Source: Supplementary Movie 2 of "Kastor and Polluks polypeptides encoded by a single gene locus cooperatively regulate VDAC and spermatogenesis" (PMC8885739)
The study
The authors examine Gm9999, a mouse gene locus active in testis and previously annotated as a long noncoding RNA. It has two predicted short reading frames, named Kastor (53 amino acids) and Polluks (40 amino acids). They made CRISPR–Cas9 knockout mice lacking one or both, and compared them with wild-type mice and with mice lacking the channel protein VDAC3.

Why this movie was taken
It is one of a set of five, one per genotype (wild type, Kastor knockout, Polluks knockout, double knockout, VDAC3 knockout). This one shows mature spermatozoa from the cauda epididymis of adult Kastor knockout mice. Single greyscale panel, cells bright on a dark background; no fluorescent marker is described for this recording and the contrast method is not stated. Recorded on an Olympus BX-53 microscope with a high-speed camera at 200 frames per second; playback speed is not stated. About 244 of the 305 frames in the file are distinct. No clock or scale bar. From such recordings the authors measured the bending angle of the midpiece.

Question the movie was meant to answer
How do spermatozoa from Kastor knockout mice move, and how does the midpiece behave during movement?

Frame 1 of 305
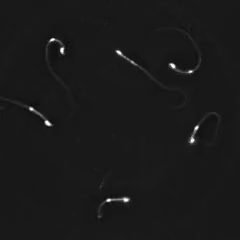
These are six mature mouse sperm, each a motor built around one axoneme. Dynein arms slide the microtubule doublets against each other, and ATP-driven, alternating activity on opposite sides turns that sliding into bends that travel tailward. Behind the head, the midpiece wraps the axoneme and outer dense fibres in a helical mitochondrial sheath; beyond it lies the longer principal piece, whose fibrous sheath anchors glycolytic enzymes. The midpiece must therefore flex while carrying its mitochondria. Including VDAC3, an outer mitochondrial membrane channel, in the comparison suggests that the authors suspect a defect in this sheath; loss of VDAC3 is known from other work to impair sperm motility.

In this Kastor knockout sample, the head and midpiece scatter or refract strongly and the thin principal piece only faintly. A bright swelling about a fifth of the way along the tail fits the midpiece–principal piece junction, probably a retained cytoplasmic droplet, which is common in cauda sperm.

Flagellar shapes differ between cells. One midpiece curls into a hook, another arcs smoothly into the principal piece, and others are nearly straight, with strong curvature only beyond the junction. At least some midpieces can thus be curved, but one instant cannot separate active beating from fixed shape, or stiffness from beat phase.

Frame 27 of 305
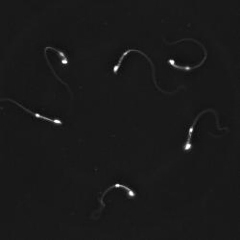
All six flagella are actively beating, and their midpieces bend with them, so the earlier hooks and straight segments were beat phases rather than fixed shapes. The lowest cell goes from a straight midpiece to a tight hook, then reopens into a broad arc. The rightmost cell bends its midpiece and straightens again, and the central cell bends, partly relaxes and bends again. Dynein-driven sliding is therefore producing curvature inside the mitochondrial sheath, though passive bending by forces from the principal piece may contribute.

The beats are uneven. The upper-left and upper-right midpieces keep the same direction of curvature, only tightening and loosening, whereas the left cell's reverses mildly as its head advances. Such one-sidedness is common in mouse sperm. In the upper-left cell, the sharpest bend shifts from the junction into the principal piece, consistent with tailward propagation.

Loss of Kastor thus has not abolished motility or midpiece flexibility; whether bending is reduced or skewed requires wild-type angles.

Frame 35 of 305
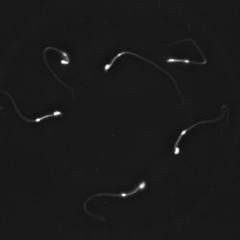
The lowest sperm now completes a true midpiece reversal. Its midpiece opens from an arch, passes through straight and curves the opposite way, swinging the head across, while the old bend persists farther down the principal piece. Dynein activity has probably switched to the opposing doublets, so this sheath can accommodate curvature in both directions. If frames were kept at 200 per second, this took roughly 30 ms.

Tailward propagation is clearer too. In the rightmost cell, the large bend moves to the tip, an opposite bend follows, and the midpiece curves again near the head. The upper-right midpiece straightens as curvature becomes concentrated in a sharp principal-piece corner, and the central cell's distal bend runs out toward the tip.

Not all cells reverse: the upper-left midpiece stays hooked and tightens, while the left cell swings its head mostly by bending just beyond the junction, its midpiece nearly straight. These could be differences in beat pattern or in local stiffness; this knockout sample alone cannot decide.

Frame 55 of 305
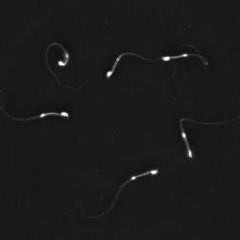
Three midpieces now show bends forming and passing out of the mitochondrial sheath. In the rightmost sperm, curvature tightens just behind the head, spreads through the midpiece and crosses the junction, ending as a sharp principal-piece corner behind a straight midpiece. Build-up is gradual but release quicker, probably as dynein activity switches sides. In the lowest sperm, the reverse bend travels tailward; its midpiece arches back the original way, then straightens as that new bend follows into the principal piece, so it alternates in both directions.

The left sperm corrects my earlier impression of a midpiece that stays nearly straight: it hooks strongly, reopens and reverses slightly, which argues against local rigidity.

The upper-left midpiece remains hooked. The upper-right midpiece stays nearly straight while its principal-piece corner gains a bright apex and its two limbs close on each other, as expected if the plane of that bend is turning edge-on because the cell rolls about its long axis; a stalled wave or local adhesion is less likely but possible. Without Kastor, many midpieces can still bend and recover, but cells vary; subtler angle changes still need wild-type comparison.

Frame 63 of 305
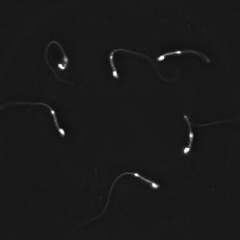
The sperm swing their heads in two ways: by bending inside the mitochondrial sheath, or by bending the axoneme just beyond it. The left sperm uses both in turn. Its midpiece arches and throws the head sideways, then straightens as the bend crosses the junction. In the lowest sperm the midpiece stays almost straight like a lever while the proximal principal piece arches and its older, opposite bend runs out toward the tip.

The rightmost midpiece, straight a moment ago, curves opposite to its last hook. Dynein activity may have switched sides near the head, but the principal-piece corner has at the same time shrunk to a bright apex with its two limbs crossing, so the whole bent cell may instead be rolling and showing its other face. Mouse sperm are known to roll in this way, turning one cheek of the head and then the other to the viewer (PMC4354980). The upper-right midpiece also changes from a slight sag to an arch as its tail doubles back along itself with a bright end, so rolling is again the simpler reading than a stall.

The upper-left midpiece was not fixed as a hook: it opens almost straight, then hooks again on the same side. Its bias is therefore an asymmetric beat rather than a locked sheath.

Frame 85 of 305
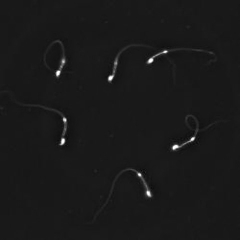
The knockout sperm beat at different rhythms, each probably set by how quickly its own dynein activity switches sides. The upper-left midpiece opens, hooks again and reopens, always curving to the same side, while the lowest and rightmost each build and release only one bend. In both of these, the midpiece tightens gradually into a hook and then opens faster. In the lowest cell, the arch then occupies the proximal principal piece, showing tailward transfer. The left midpiece arches twice, the upper-right midpiece deepens its arch and eases, and the central one bends only mildly as the sharp bend beyond its junction relaxes into a broad arc.

The rightmost sperm has very probably rolled about its long axis. Its principal-piece corner passes through the bright apex and opens into a loop turning the other way, and its midpiece now hooks to the side opposite its hook before the corner formed. Both bends changing side together is what turning one asymmetric shape over would produce, so this switch need not mean that opposing dyneins took over. In the upper-right sperm the head advances, and the folded distal bend now lies farther along the tail, so the wave has not stalled.

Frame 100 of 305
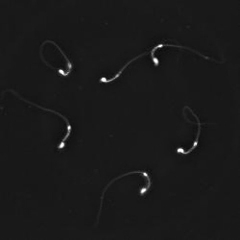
All six sperm are now building a new midpiece bend, while older curvature persists or travels down the principal piece. The central sperm shows an alternating beat most clearly: its midpiece goes from nearly straight to curved against the arc still in its principal piece, as that arc flattens and moves tailward. Opposing dynein activity has probably taken over near the head before the earlier bend has cleared. The left midpiece straightens, then arches as its distal wave moves toward the tip.

The upper-left, upper-right and lowest midpieces snap into hooks, the upper-left turning from straight to about 100° within some 30 ms if the frames lie 5 ms apart, and then tighten only slowly; gradual build-up followed by faster release is therefore not a general rule. The rightmost midpiece curves in the same sense as its distal loop, which lengthens and shifts away from the junction.

The upper-right distal corner has opened and moved outward, arguing against lasting adhesion. All six midpieces can thus bend without Kastor, although normal bending angles remain unproven.

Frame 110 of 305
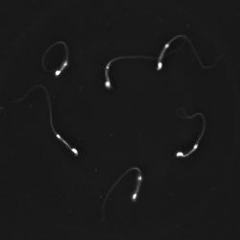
The midpiece bends are passing into the principal piece, but individual sperm reset the mitochondrial sheath differently. The central cell reverses fully: its midpiece straightens, then bows the opposite way, swinging the head around as the new curve merges with an arch beyond the junction. The left midpiece also reverses, bowing briefly before straightening. That counter-bend now lies just past the junction, with the older bend ahead of it toward the tip, as expected if opposing dynein groups take turns and each bend propagates.

The upper-left, upper-right and lowest hooks open without clear reversal, their curvature shifting into the proximal principal piece. The lowest opens steadily, whereas the upper-right holds its hook, then releases abruptly. The rightmost midpiece partly straightens and curves again on the same side while its distal loop shrinks toward the tip.

Without Kastor, the sheath can still reverse in some cells; one-sided beating in others could reflect dynein bias or uneven stiffness, which shape alone cannot distinguish.

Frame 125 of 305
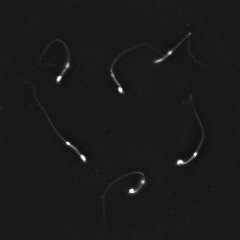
The sperm are recycling their midpieces while earlier bends leave through the tail. The upper-left midpiece makes a complete one-sided cycle: it hooks quickly, holds, then opens almost straight as its looped principal piece uncurls. The rightmost midpiece also straightens and hooks again on the same side while its distal loop unwinds to a small bend at the tip.

The upper-right sperm revises my one-sided reading of that cell. Its midpiece straightens, then curves opposite to the sharp principal-piece bend, suggesting that opposing dyneins engage near the head before the older bend clears. The head looks narrower and the corner carries a bright point, so rolling or out-of-plane bending could account for some of the apparent reversal.

The left midpiece arches, straightens and begins a faint new arch as its distal wave runs out and the cell advances. The central bend relaxes into a broad principal-piece arc, whereas the lowest hook tightens progressively. Without Kastor, these sheaths still bend and recover repeatedly.

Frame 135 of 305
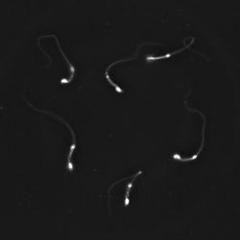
The sperm hand midpiece bends to the principal piece at different speeds, as expected if each flagellum times its own dynein switching. The left cell shows one whole transfer: its midpiece arches, the bend crosses the junction, and the midpiece straightens, then curves faintly the other way behind a broad principal-piece arch. The lowest cell instead releases its hook abruptly, leaving a sharp bend beyond the junction and slight counter-curvature in the midpiece; the bright apex of that bend suggests it is seen edge-on. The upper-left hooks again quickly, then tightens more slowly, with older bends still in its tail. The rightmost tightens a new hook on its former side to nearly 80° and then eases, while the central cell deepens an arch spanning the junction.

The upper-right "corner" opens into a small loop turning in the same sense as the midpiece. The bend has gone through an edge-on phase as the cell rolls, so my previous inference of side-switching there is unsafe.

Without Kastor, some sheaths still reverse mildly, but amplitude remains uncompared with wild type.

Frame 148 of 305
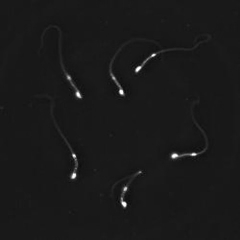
The sperm are now switching bend direction at the base of the flagellum, including cells I had treated as one-sided. The left sperm gives the fullest cycle: its midpiece curves one way, straightens, then arches the other way as the older principal-piece bend runs to the tip, consistent with alternating dynein groups. The lowest midpiece holds its slight counter-curve, straightens, then rapidly hooks near the head, against a sharp distal bend that barely moves.

The upper-left hook holds, then releases abruptly; the midpiece straightens and the junction region bends slightly opposite, so "always the same side" was too strong. The rightmost midpiece also flattens and faintly reverses as its bend enters the proximal principal piece, while the central arch is still moving out of the midpiece.

The upper-right midpiece changes from a sag to an arch, but its head sharpens and broadens, so rolling may explain that apparent reversal. Without Kastor, the sheath permits two-sided bending, though reversals are often shallow; whether wild-type ones are deeper is untested here.

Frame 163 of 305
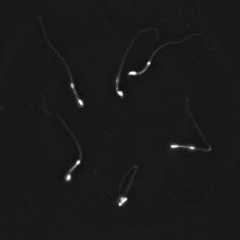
The sperm are all at different beat phases, and the midpiece responds on both sides. The upper-right sperm gives the cleaner reversal I lacked before: its midpiece arch straightens, then bows the opposite way, while the older arch sits in the proximal principal piece. The two coexisting bends, with the head staying broad or elongated, fit opposing dyneins taking over near the head.

The left midpiece passes its arch across the junction and straightens. The rightmost hooks quickly in the same sense as its principal-piece bend, then reopens, leaving a sharp corner; its narrowed head suggests that rolling exaggerates that angle. The central midpiece straightens, then bends again on its former side, mostly at the neck.

The lowest hook tightens until head and junction nearly meet, but foreshortening may contribute. The upper-left midpiece stays nearly straight while its distal bend runs off the tip, a lull before weak new curvature. Without Kastor, strong bending and reversal remain possible, though not on every beat.

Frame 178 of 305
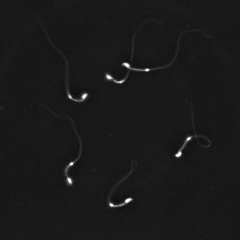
Base reversal now appears in the central sperm, which has one of the clearest two-sided beats so far. Its midpiece straightens from a neck bend, then curls deeply the other way while the older arch stays in the principal piece, as expected when opposing dyneins take over. The upper-right head overlaps this flagellum during the swing, so contact could contribute. The left midpiece likewise bows gradually against its principal-piece bend.

The upper-left sperm hooks quickly to about 100° and holds, but on the side opposite all its earlier hooks. This follows its long straight phase, when its head had looked thin, so it may have rolled over rather than reversed its beat. The rightmost sperm gives a cleaner case of rolling: its principal-piece corner shrinks to a bright apex and reopens as a loop, and its midpiece arches to the side opposite its last hook, the two bends changing side together.

The lowest sperm holds its fold, then opens abruptly, leaving curvature at the junction; the U exposed during opening indicates a largely real hook rather than foreshortening alone. The upper-right bend passes beyond the junction, straightening its midpiece. Without Kastor, the sheath can thus bend strongly, and in the central cell reverse.

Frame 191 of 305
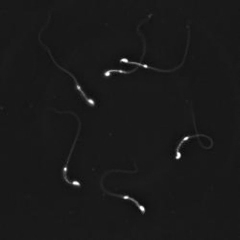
Opposing dynein groups are now taking turns at the base in several sperm. The central cell completes a two-sided beat: its deep curl slides past the junction, the midpiece straightens, then hooks the other way near the head. That new bend forms in free flagellum, away from the crossing with its neighbour, so contact is unlikely to be the main cause. The lowest cell likewise flattens its midpiece and arches it oppositely, while the old curve broadens beyond the junction. The left midpiece holds its counter-bend at roughly 70–80° as the curvature gathers into a hook and the head swings aside, showing that reversals here need not be shallow.

Other beats differ. The upper-left hook releases abruptly, in about 20–30 ms, then its midpiece stays nearly straight, with weak counter-curvature around the junction. The upper-right sag becomes only a slight arch. The rightmost midpiece arches quickly in the same sense as its scarcely moving loop, then eases slightly. Without Kastor, marked two-sided bending remains possible, but cells use it unequally.

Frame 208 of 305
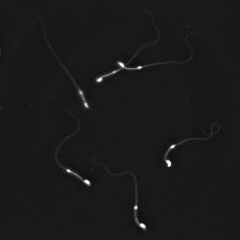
Bends are leaving the midpiece tailward in most sperm, and several then engage the opposing dynein group at the base. The lowest cell shows this best: its arch crosses the junction, the midpiece straightens, then hooks the other way while the old arch sharpens in the principal piece. The upper-right midpiece deepens its arch, then flips quickly into a sag as the arch moves past the junction. It crosses the central flagellum, so contact may add to the flip. The central hook spreads along its midpiece and straightens. The left hook holds before opening rapidly to slight counter-curvature.

The rightmost midpiece straightens and curves again as its loop shrinks toward the tip, keeping to the side it has used since it rolled.

The upper-left sperm's head narrows and dims while its whole tail looks straight, probably because it has rolled until its beat plane is edge-on. Its earlier "lull" may therefore have been partly a viewing effect, and its midpiece angle here would understate true bending.

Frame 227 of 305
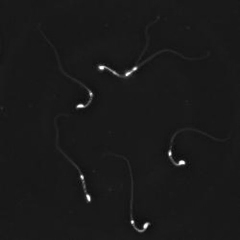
Sperm are charging the midpiece with new bends while older ones clear the tail. The central cell completes a transfer: its sag deepens into a V, crosses the junction, and the midpiece then curves faintly the other way at the neck, as expected if opposing dyneins engage. The left midpiece deepens its arch to about 50°, then straightens quickly as the head swings and the old principal-piece bend moves tipward. The lowest hook instead deepens steadily into a U.

The upper-left head broadens, then its midpiece snaps into a hook and holds, now back on its original side, opposite its previous hook. The edge-on phase between these two hooks supports rolling as the reason the side changed, and rolling may exaggerate the onset speed.

The rightmost midpiece straightens, then hooks again on its former side, joining a broad principal-piece arch. Its distal loop curves against the midpiece here, so the tail carries both bend directions although the midpiece remains biased.

The upper-right midpiece looks shortened where it overlaps the central flagellum, so tilt or folding makes its angle unreliable. Strong midpiece bending thus persists without Kastor.

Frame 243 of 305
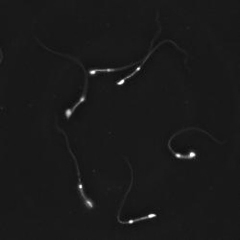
The sperm are mostly in the release phase, passing midpiece bends into the principal piece. The lowest cell does so first: its U opens progressively, the midpiece straightens, and a sharp bend then sits just beyond the junction. The upper-left and rightmost hooks tighten slowly, the upper-left after a brief easing, then open almost together, each losing most of its bend within about 30 ms and leaving curvature in the proximal principal piece; at the end of this stretch the rightmost midpiece still keeps a shallow bend of its former sense. These two cells lie well apart, so the coincidence is probably chance, but the speed shows that a tightly curved sheath can let go quickly, as expected if dynein activity switches sides and stored elastic strain helps it open.

The central cell's faint neck counter-curve grows into a full midpiece arch, supporting an opposing-dynein stroke, before it too straightens.

The upper-right midpiece lengthens and looks nearly straight as its head defocuses and sharpens, fitting the suspected tilt through depth. The left midpiece bows shallowly, its blurred head making the angle less reliable. Without Kastor, sheaths still recover from deep bends.

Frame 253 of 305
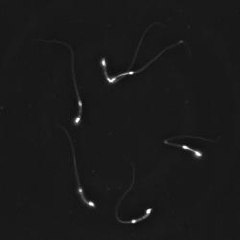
The sperm have moved from release to recharging, and several start the next midpiece stroke on its former side. The upper-left midpiece straightens, then begins to hook again the same way, with a straight stretch separating it from the old bend now far down the tail. The left midpiece deepens its bow, now in sharper focus. The lowest stays straight, then curves smoothly over a few frames in the same sense as its principal-piece bend.

The rightmost instead opens to slight counter-curvature around the junction. Its principal-piece arch narrows to a corner with a bright apex, so that bend is probably turning edge-on as the cell rolls, as it did in its earlier corners.

The central midpiece sags and swings its head until its junction overlaps the upper-right head. The resulting "V" is therefore largely two cells, not one sharply bent midpiece, and contact may add to it. The upper-right midpiece arches while an opposite bend occupies its proximal principal piece and the older one nears the tip, fitting alternating dynein activity. Repeated recharging thus continues without Kastor.

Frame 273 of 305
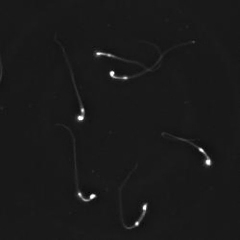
The sperm are completing the new midpiece strokes, and the upper-right cell shows an alternating beat. Its arch straightens and separates from the central junction; the midpiece then curls the other way at the neck as the old arch travels down the principal piece. The reversal follows that separation, so opposing dyneins explain it better than contact.

The central sag likewise gives way to a slight arch, but its midpiece looks progressively shorter, so tilt makes the angle unreliable. The rightmost midpiece hooks quickly from near-straight, then passes its bend into the proximal principal piece. This hook is on the side opposite its last one and comes as its tail doubles back edge-on, so the cell has probably rolled over again and its beat may still be one-sided.

The left bow deepens into a U and is beginning to open again at the end. The upper-left midpiece shortens to about half its former length in view while its head becomes round, so it is bending out of the image plane, toward or away from the viewer, and its true angle is hidden. The lowest hook tightens before opening faster, leaving its curve just beyond the junction. Sheaths lacking Kastor still bend deeply and recover.

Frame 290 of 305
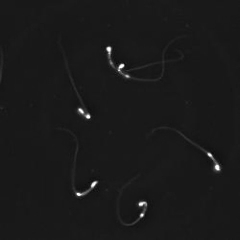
The knockout sperm are again out of step: some pass bends tailward while others start the next midpiece stroke. The left sperm re-tightens its hook, then opens it, leaving the bend at the junction. In the upper-right sperm, the neck curl eases as its bow moves down the principal piece and sharpens; the neck then bends again on the same side, now overlapping the central flagellum, so contact may contribute. The lowest midpiece stays straight, then hooks at the neck in the same sense as its tail arc.

The central midpiece lengthens before sagging deeply, supporting the suspected earlier tilt. Its swing and the lowest cell's hook happen to fall together, each taking only a few frames.

The upper-left midpiece swings through the line of sight: its head merges with the junction, then reappears on the other side, beside the tail. The flagellum is therefore folding back on itself at the junction, largely out of the image plane, so depth hides part of the angle. The rightmost midpiece rehooks and straightens as its narrow distal loop opens into a broad arc. Deep bending and release persist without Kastor.

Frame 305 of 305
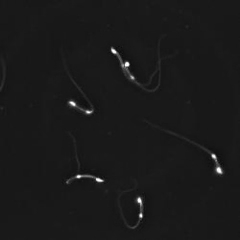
The knockout sperm pass or release bends from their midpieces, and the left sperm gives a clear stroke reversal. Its midpiece straightens as the old bend moves beyond the junction and sharpens in the principal piece; the midpiece then arches gradually the other way. Opposing dynein groups probably take over at the base before the older bend clears.

The upper-left sperm stays folded. Its midpiece regains full length in view and is nearly straight, but it still lies only about 30–40° from the tail as the fold broadens into a U just past the junction. The fold is therefore real rather than a foreshortening effect, and it lies at the end of the sheath rather than within it. The rightmost midpiece hooks sharply at the neck, then reopens as its distal bend clears the tip. The lowest holds its hook before opening, leaving a U beyond the junction. These last two openings are quick, about 15–20 ms if the frames lie 5 ms apart.

The central sag relaxes to slight neck counter-curvature, but its flagellum now runs against the upper-right sperm's, so contact could contribute. Without Kastor, these sheaths remain flexible and can reverse, though wild-type angles are needed to detect a reduction.

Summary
Six Kastor-knockout sperm beat throughout. Dynein slides doublet microtubules, and the flagellum converts this into bends that typically form near the head, flex the mitochondrial sheath and pass into the principal piece. By frame 27 the midpieces are bending. By frame 35 the lowest sperm reverses its midpiece, and by frames 55–63 bends clearly cross the junction. Around frames 100–148, several midpieces curve against older distal bends, probably because opposing dynein groups take over before those bends clear. The central sperm gives a strong two-sided beat around frames 178–191. Deep hooks form again at frame 227, mostly release by 243 and recharge by 253. The left sperm reverses again by frame 305, while the upper-left ends folded at its junction. Cells stay out of step. Some hook repeatedly to one side, and that side can switch when the cell appears to roll about its long axis. Every fifth frame repeats, but the 244 distinct frames advance evenly with no sign of gaps. At 5 ms each they cover about 1.2 s, and in the upper-left, rightmost and lowest cells hooks return roughly every 0.1 s, near the 6–9 Hz beat of free-swimming mouse sperm (PMC4354980). Rolling and overlap distort some angles.

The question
The movie answers this partly. These Kastor-knockout sperm remain motile: the heads swing, several cells advance, and bends travel tailward. Their midpieces are not rigid: hooks appear in three cells at frame 227, often turning through about 100°, and smooth midpiece arches at frames 148 and 305. Reversals are seen best in the lowest cell (frames 35 and 191), the central cell (100–110 and 178–191) and the left cell (148, 191 and 305), but not on every beat. The side changes of the rightmost cell (between frames 49 and 69, around 165, around 250) and probably of the upper-left cell (around 160 and 208) fit rolling better than reversal. In the study's single wild-type movie, midpieces also hook, reverse and roll. The same turning-angle measure gave similar values in both: median 27° here and 31° in wild type, and above 60° in 23% and 21% of measurements. This shows no gross stiffening, but it rests on a few cells measured repeatedly and loses the tightest folds and overlaps, so it cannot exclude a moderate change in bending either way. Neither movie reveals mitochondrial structure or VDAC3 function, so any cause remains open.

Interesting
First, tight bends often sit just beyond the midpiece–principal piece junction, as in the upper-left and left cells at frame 305. Stiffness may drop there, or the bright swelling, probably a cytoplasmic droplet, may add load. Wild-type sperm show both the swelling and such bends, so neither is peculiar to the knockout. Curvature mapping across genotypes, with and without droplets, would test the cause.

Second, some midpieces look beaded (left and lowest, frame 148). This could reflect uneven mitochondrial packing, but rolling, focus or compression could produce it, and some wild-type midpieces look beaded too, so confidence is low. Electron microscopy or super-resolution imaging of labelled mitochondria would help.

Third, the rightmost sperm hooks to one side for several beats, then its principal-piece bend narrows to a bright edge-on apex, reopens as a loop, and the midpiece hooks to the other side. This is probably a one-sided beat seen from alternate faces; in other work, rolling lets mouse sperm with an asymmetric beat swim on average straight (PMC4354980). The rolling is fairly certain, an unchanged dynein bias less so. The upper-left cell's slow fold at frames 253–305 also runs largely out of the image plane, so flat midpiece angles can mislead. Three-dimensional tracking relative to the head's hook would separate rolling from true reversal.

